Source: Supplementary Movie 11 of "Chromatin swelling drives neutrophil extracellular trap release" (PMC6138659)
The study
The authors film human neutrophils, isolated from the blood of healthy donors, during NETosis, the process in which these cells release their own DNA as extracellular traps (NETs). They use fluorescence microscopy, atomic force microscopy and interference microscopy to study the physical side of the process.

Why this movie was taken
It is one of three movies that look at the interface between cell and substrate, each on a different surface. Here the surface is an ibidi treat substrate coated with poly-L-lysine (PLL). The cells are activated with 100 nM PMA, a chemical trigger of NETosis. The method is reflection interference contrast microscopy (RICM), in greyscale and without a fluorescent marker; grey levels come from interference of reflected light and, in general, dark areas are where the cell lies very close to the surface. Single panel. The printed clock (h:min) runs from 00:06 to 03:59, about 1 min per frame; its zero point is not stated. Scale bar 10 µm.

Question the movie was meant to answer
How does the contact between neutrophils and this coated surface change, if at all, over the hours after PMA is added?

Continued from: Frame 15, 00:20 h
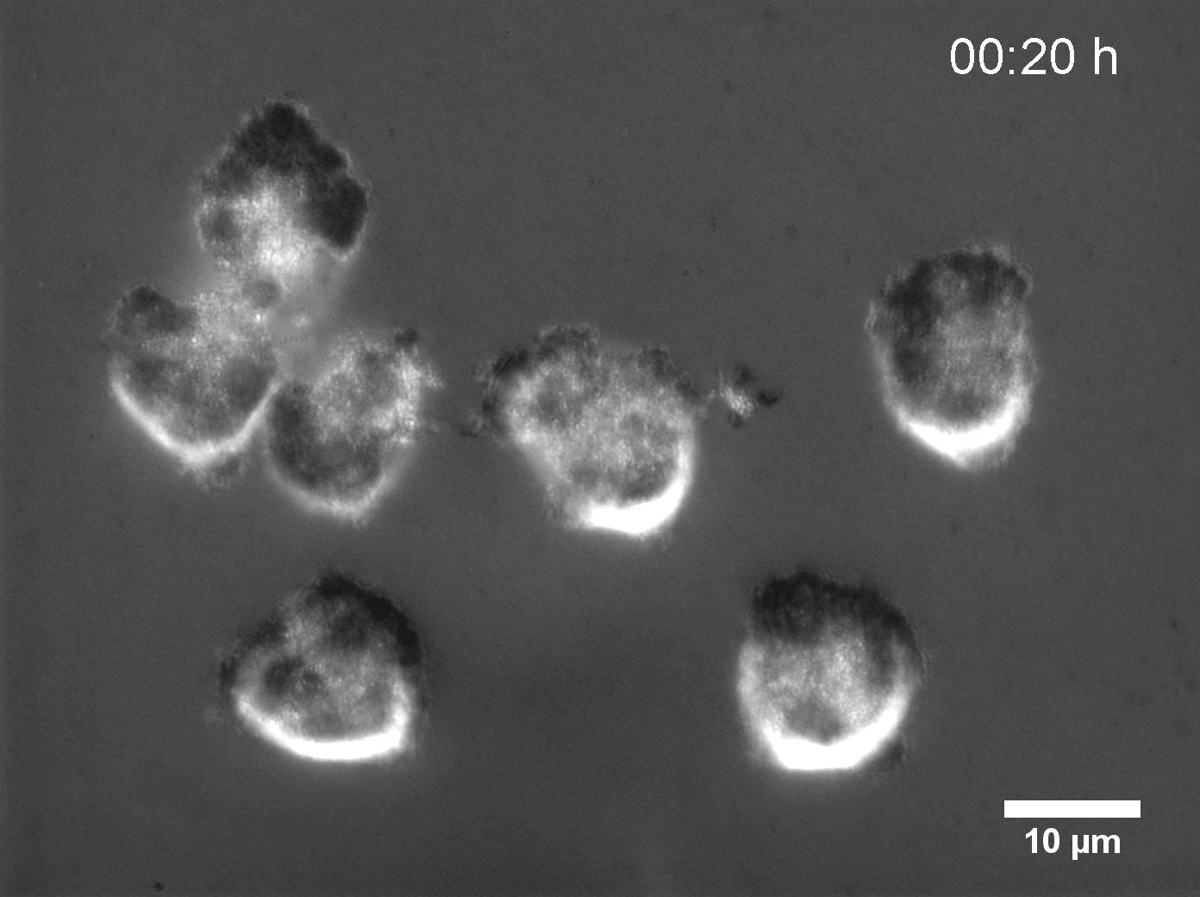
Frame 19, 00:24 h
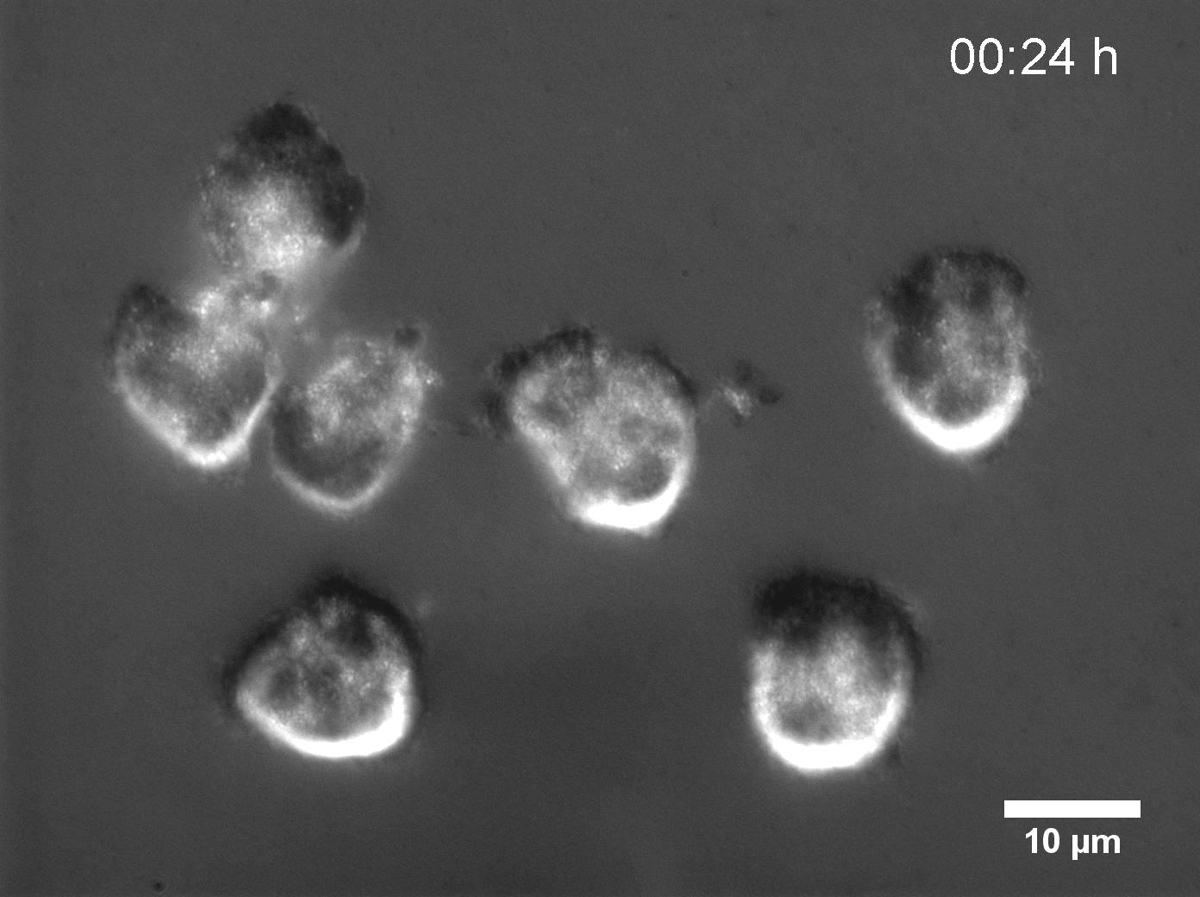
The neutrophils are settling into stable, lopsided adhesion: the main contact zones hold while thin marginal membrane comes and goes around them. The lower-right cell keeps its dense cap and a dark contact arc along one flank. A ragged fringe returns on its opposite flank around 00:22, so low ruffling, probably driven by actin, continues where the membrane is not held down.

By 00:24 this flank, the far-right cell's small fringe, the lower-left cell's ragged flank and the uppermost cell's scallops all look smooth at once. Specks on the substrate blur in the same minutes, so defocus probably hides the thin membrane, and the smoothing is not evidence that the cells have drawn it in.

The central cell's outlying tip stays in place, but its link is barely detectable, which the soft image could also explain. Polylysine may help hold such remnants even when the cell no longer maintains them. Whole-cell attachment persists, with no visible NET release.

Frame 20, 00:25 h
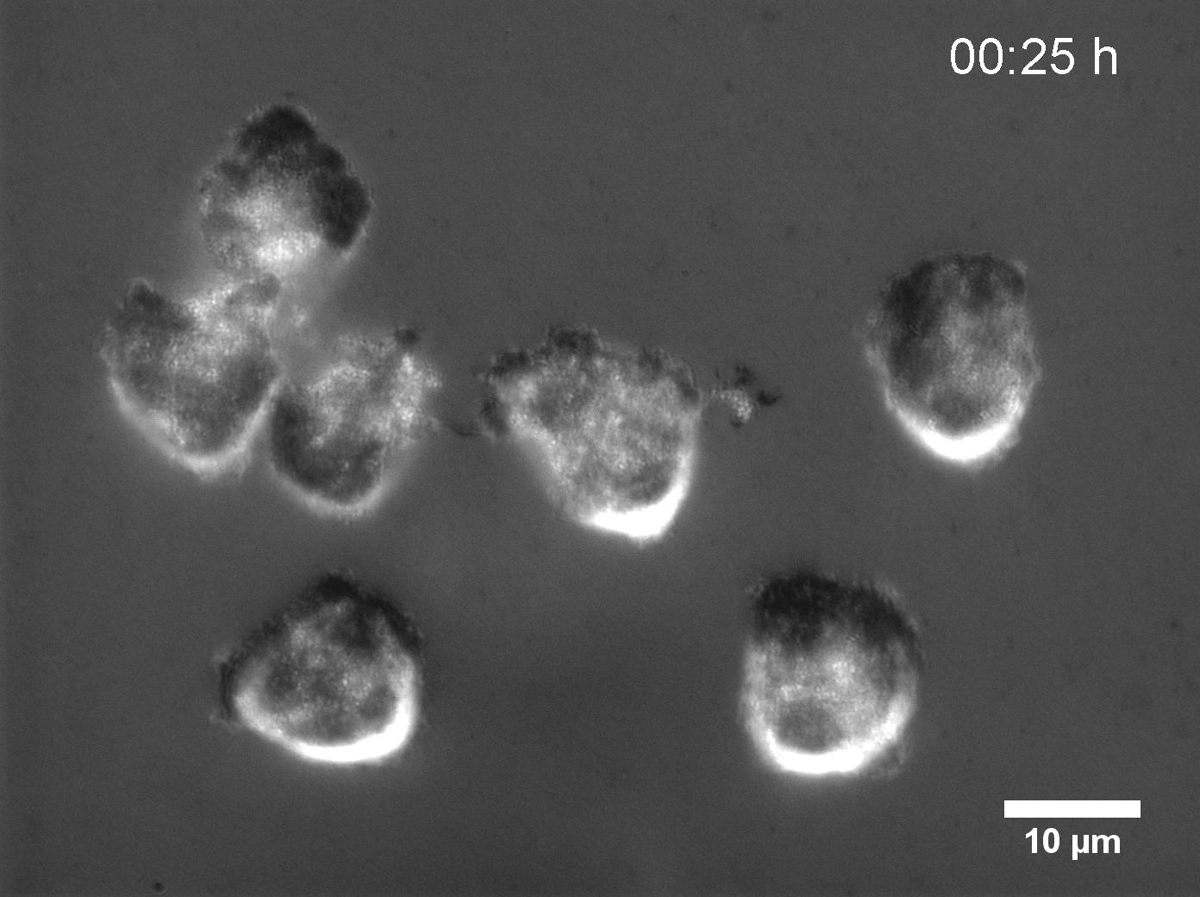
The neutrophils keep essentially the same adhesion pattern over this minute: dense contact on one side and lifted membrane on the other, with the lower-right cell's contact cap unchanged. The image is sharper again, and the uppermost cell's scalloped contact lobes and other ragged edges are visible, so these small margin structures persisted through the soft image at 00:24.

Thin, weakly apposed membrane lines the margins. A faint veil borders the lower-right cell beside its bright crescent, and a smaller fringe edges the far-right cell, probably low ruffles or residual membrane; whether they are newly extended is uncertain across the focus change. The central cell's lower margin looks more pointed, perhaps from local cortical tension, while its outlying remnant stays fixed as a cluster of granular, closely apposed patches, again joined to the body by a thin link. No detachment or NET release is visible.

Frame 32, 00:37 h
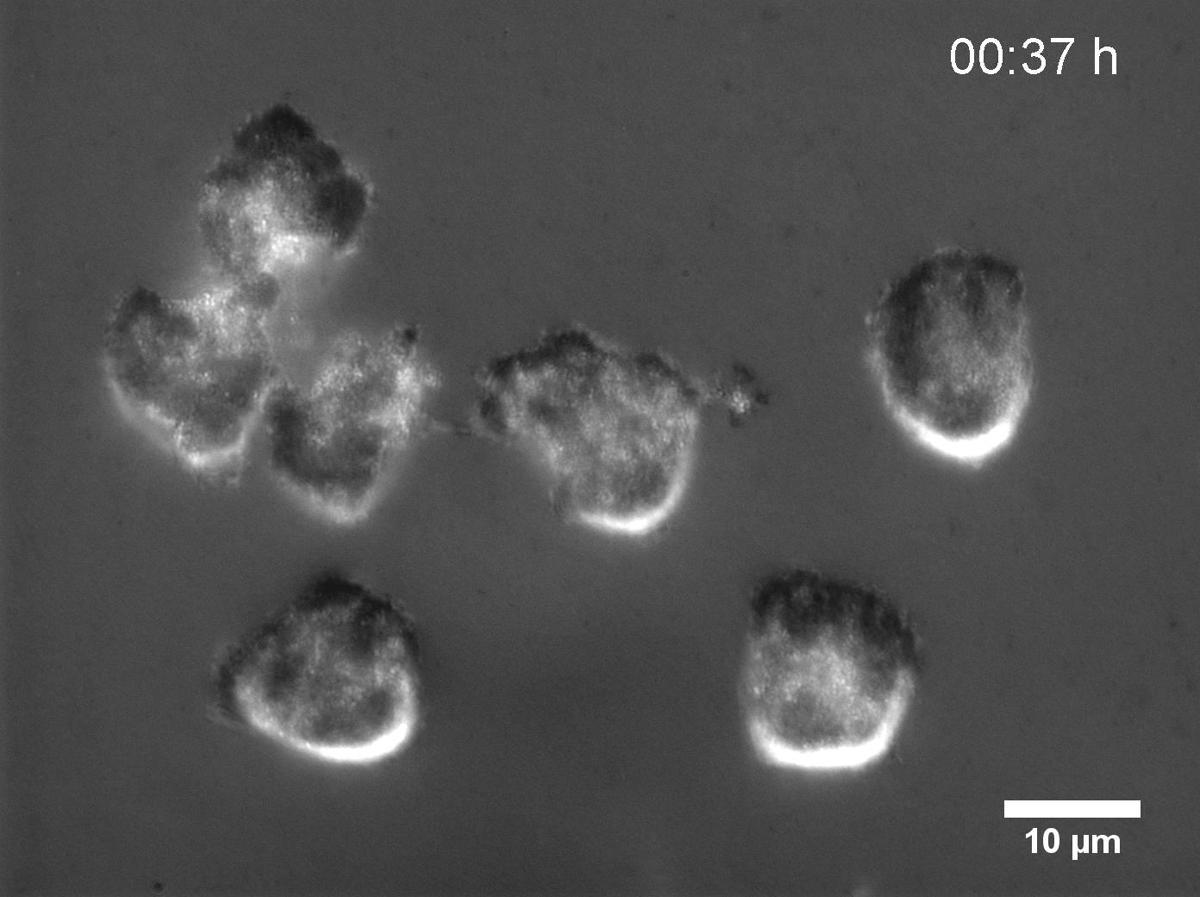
The neutrophils have entered a slow phase: over 12 minutes, whole-cell positions and main contact zones barely change while their margins are remodelled. In the lower-right cell, close contact spreads from the dense cap down one flank as a broader dark band. The faint veil beside its crescent disappears within the first two minutes and does not return, so it was a short-lived ruffle or a retracting remnant.

The central cell's crescent gradually thins and shortens, and its smooth lower flank becomes ragged with a new dark lobe. This membrane is probably settling toward the surface or losing its steep curvature; the lower cells keep strong crescents, so defocus alone is unlikely. The far-left cell's lifted rim likewise shrinks to a short segment at its lower tip.

Actin turnover probably still drives this local remodelling, while polylysine helps keep established contacts in place. The central cell's outlying remnant remains tethered. No detachment or NET release is visible.

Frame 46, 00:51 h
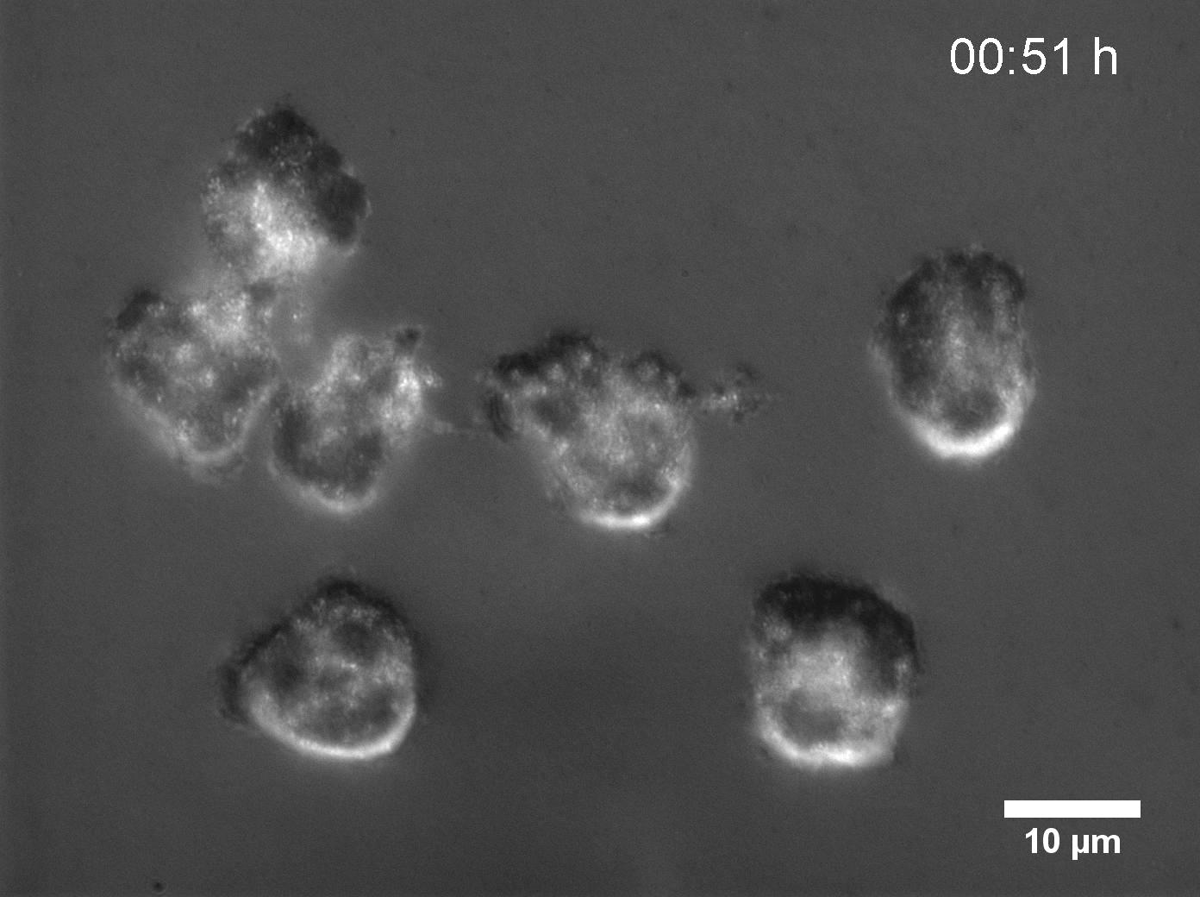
The neutrophils stay in place but relax their steep, lifted margins while the underside is rearranged. In the lower-right cell, the crescent thins and dims steadily through the interval, its bright area falling by more than half, as the opposite contact cap becomes denser and more continuous. The lower-left cell's crescent also weakens, and its underside divides into separate dark contact patches by about 00:42. Lower cortical tension could let these margins flatten toward the surface, perhaps as PMA-driven signalling alters actin. The far-right cell keeps a strong crescent, so the change is uneven. Substrate specks are slightly soft at 00:51, but no softer than at 00:24 when the crescents were broad, so defocus is unlikely to be the main cause.

Small rounded bright spots appear along the lower-right cell's cap and the central cell's upper margin, probably membrane blisters or pockets lifted off the surface. The central cell's outlying remnant stays in place; its dark contact patches fluctuate from minute to minute and happen to be faint at 00:51. No whole cell detaches, and no NET release is identifiable.

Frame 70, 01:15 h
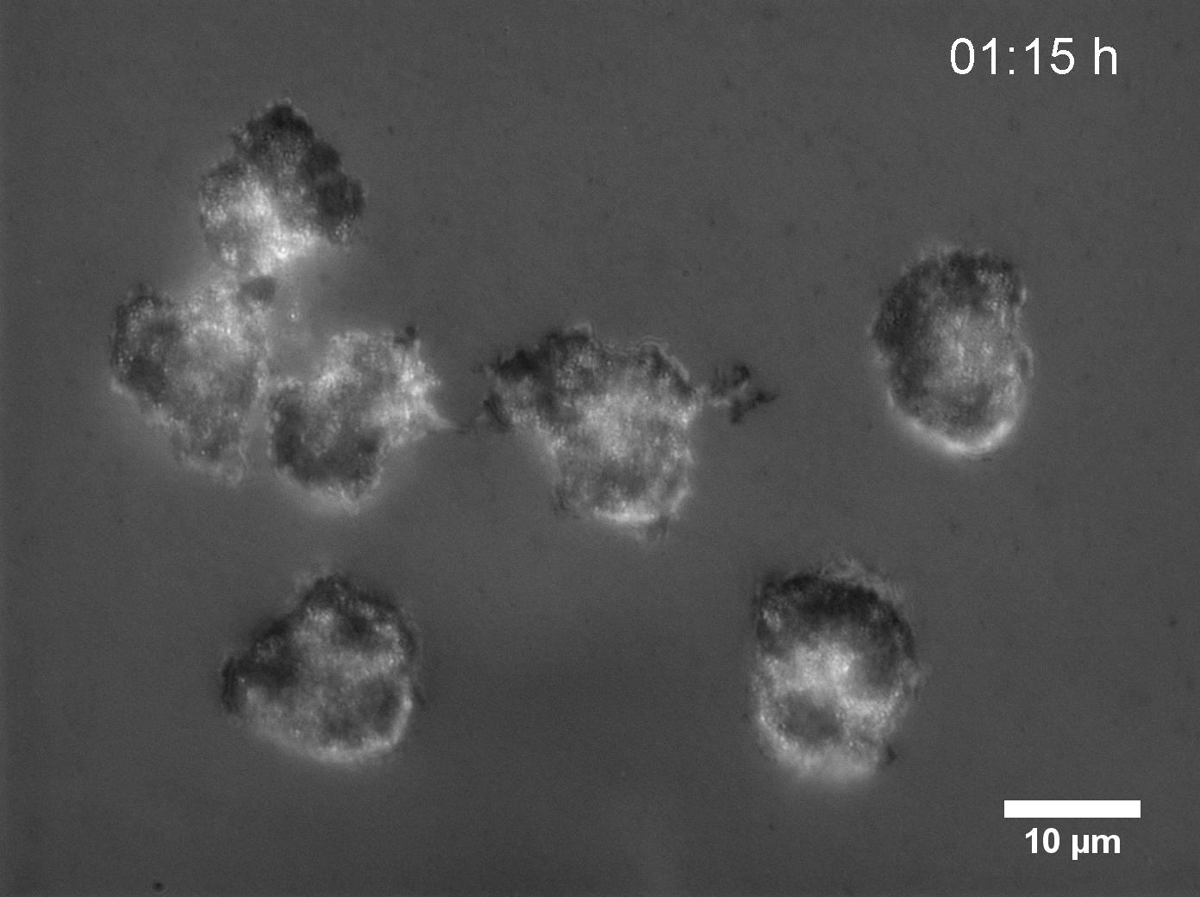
The neutrophils keep their places and main contact zones while their smooth, lifted margins give way to irregular edges. The central cell's crescent breaks up from about 01:03, leaving a ragged lower border, and the far-left cell largely loses its rim. The far-right cell's crescent, still strong at 00:51, also dims, so relaxation now reaches nearly every cell. Falling cortical tension, or a weaker link between membrane and actin cortex, could let these margins flatten and ruffle. Specks on the substrate become sharper rather than blurred and the background stays steady, so defocus or a dimmer lamp does not explain the loss.

Local membrane activity continues. The lower-right cell has a small close-contact foot beside its crescent that comes and goes within minutes, most clearly between 00:59 and 01:08, and a thin fringe borders its cap at 01:15. Its actin is therefore probably still dynamic, although passive membrane flaps are possible.

The central cell's outlying remnant tightens its hold: from about 01:06 its close contact roughly doubles, from about 5 to more than 10 µm², though it still fluctuates. No detachment or NET release is identifiable.

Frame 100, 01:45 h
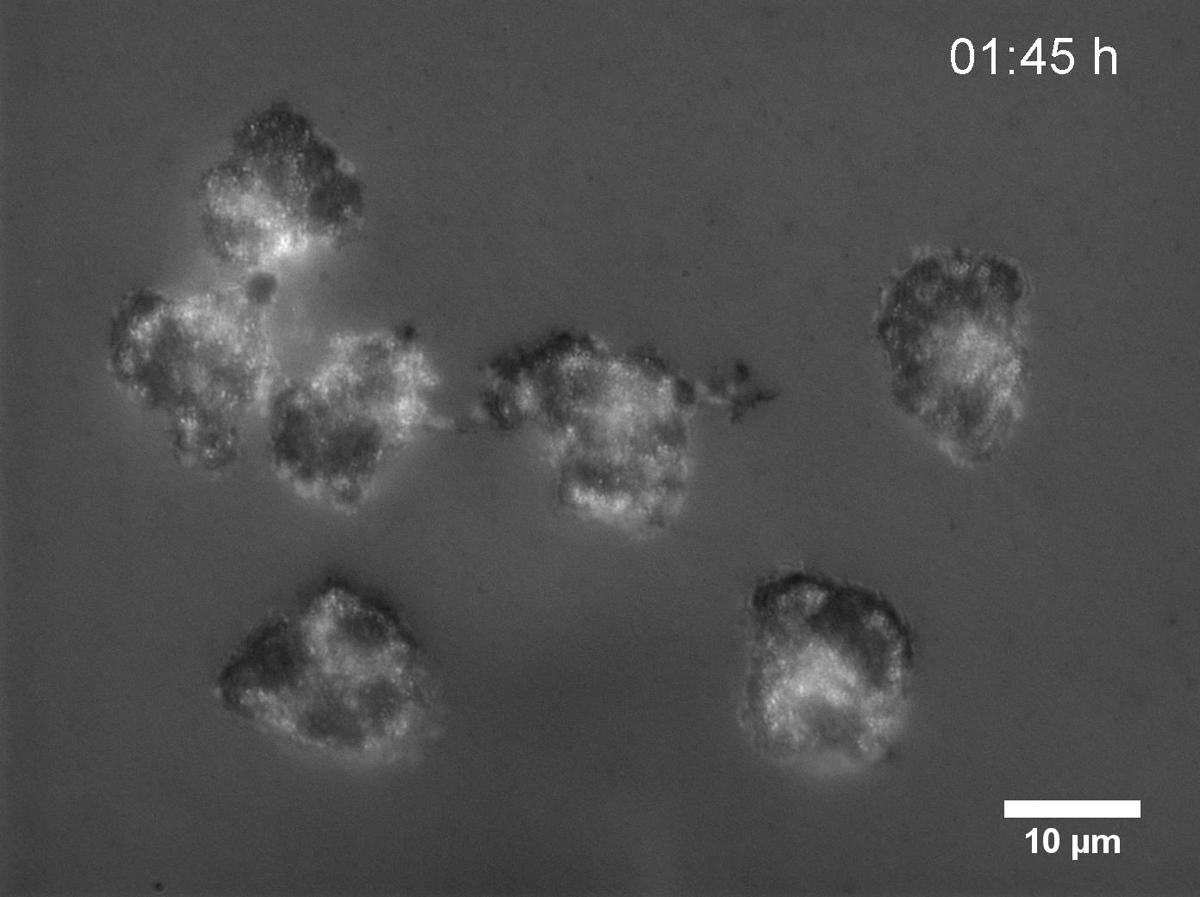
The neutrophils lose most of their remaining lifted, smooth margins but keep their positions and main contact zones, so adhesion is remodelled rather than released. The far-right cell's crescent is nearly gone by about 01:25, and its rounded lower end then narrows to an irregular taper, suggesting that weakly held membrane there is drawn in or lifts away. The lower-left cell's crescent fades less steadily, sharpening again around 01:30 before breaking up. Substrate specks stay equally sharp meanwhile, so these changes belong to the cells and support real loss of tension or cortical support.

In the lower-right cell, bright pockets open within the contact cap, leaving a dark outer rim: the membrane probably lifts locally while the edge stays pinned. Polylysine could provide that hold even if actin weakens. In other studies of NETosis, neutrophil elastase degrades F-actin [PMC4471680], and actin staining is reported lost by about two hours after PMA [PMC7502743]; RICM shows neither actin nor chromatin directly. The central cell's outlying remnant remains anchored, and no detachment or NET release is identifiable.

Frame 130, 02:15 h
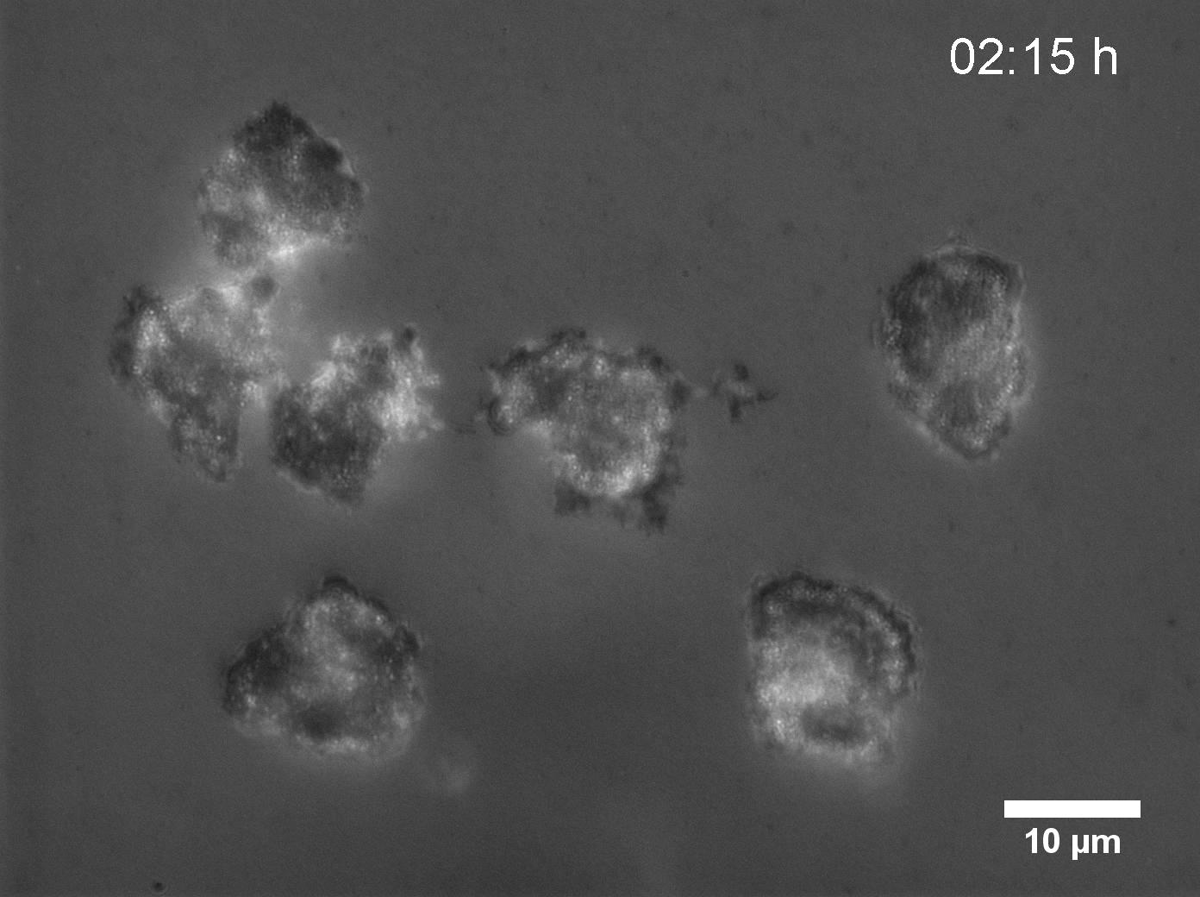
The neutrophils' bodies are beginning to round up while parts of their margins stay stuck to the surface. The central cell shows this best: dark feet appear at its lower border from about 01:50, and by 02:10 the body above them has a smooth, curved edge, leaving a ragged, closely apposed skirt by 02:15. Probably the cell body draws in or lifts while the peripheral membrane stays pinned; flat new protrusions are possible, but the inward-curving body edge favours pinning. Polylysine may help, but companion recordings on uncoated plastic and on glass also show skirts left behind by rounding cells, so it need not be the cause.

The lower-right cell's contact cap thins to a dark band along its outer margin as the interior lifts. The far-right cell exchanges its knobbly border for a smoother, continuous outline with a more even underside. Loss of actin ruffles and pressure from swelling chromatin, both reported in NETosis, could produce this, but neither is visible here.

The central cell's remnant stays anchored though its close contact drops by about half around 02:12 and its link fades again. No cell detaches, and no NET release is identifiable.

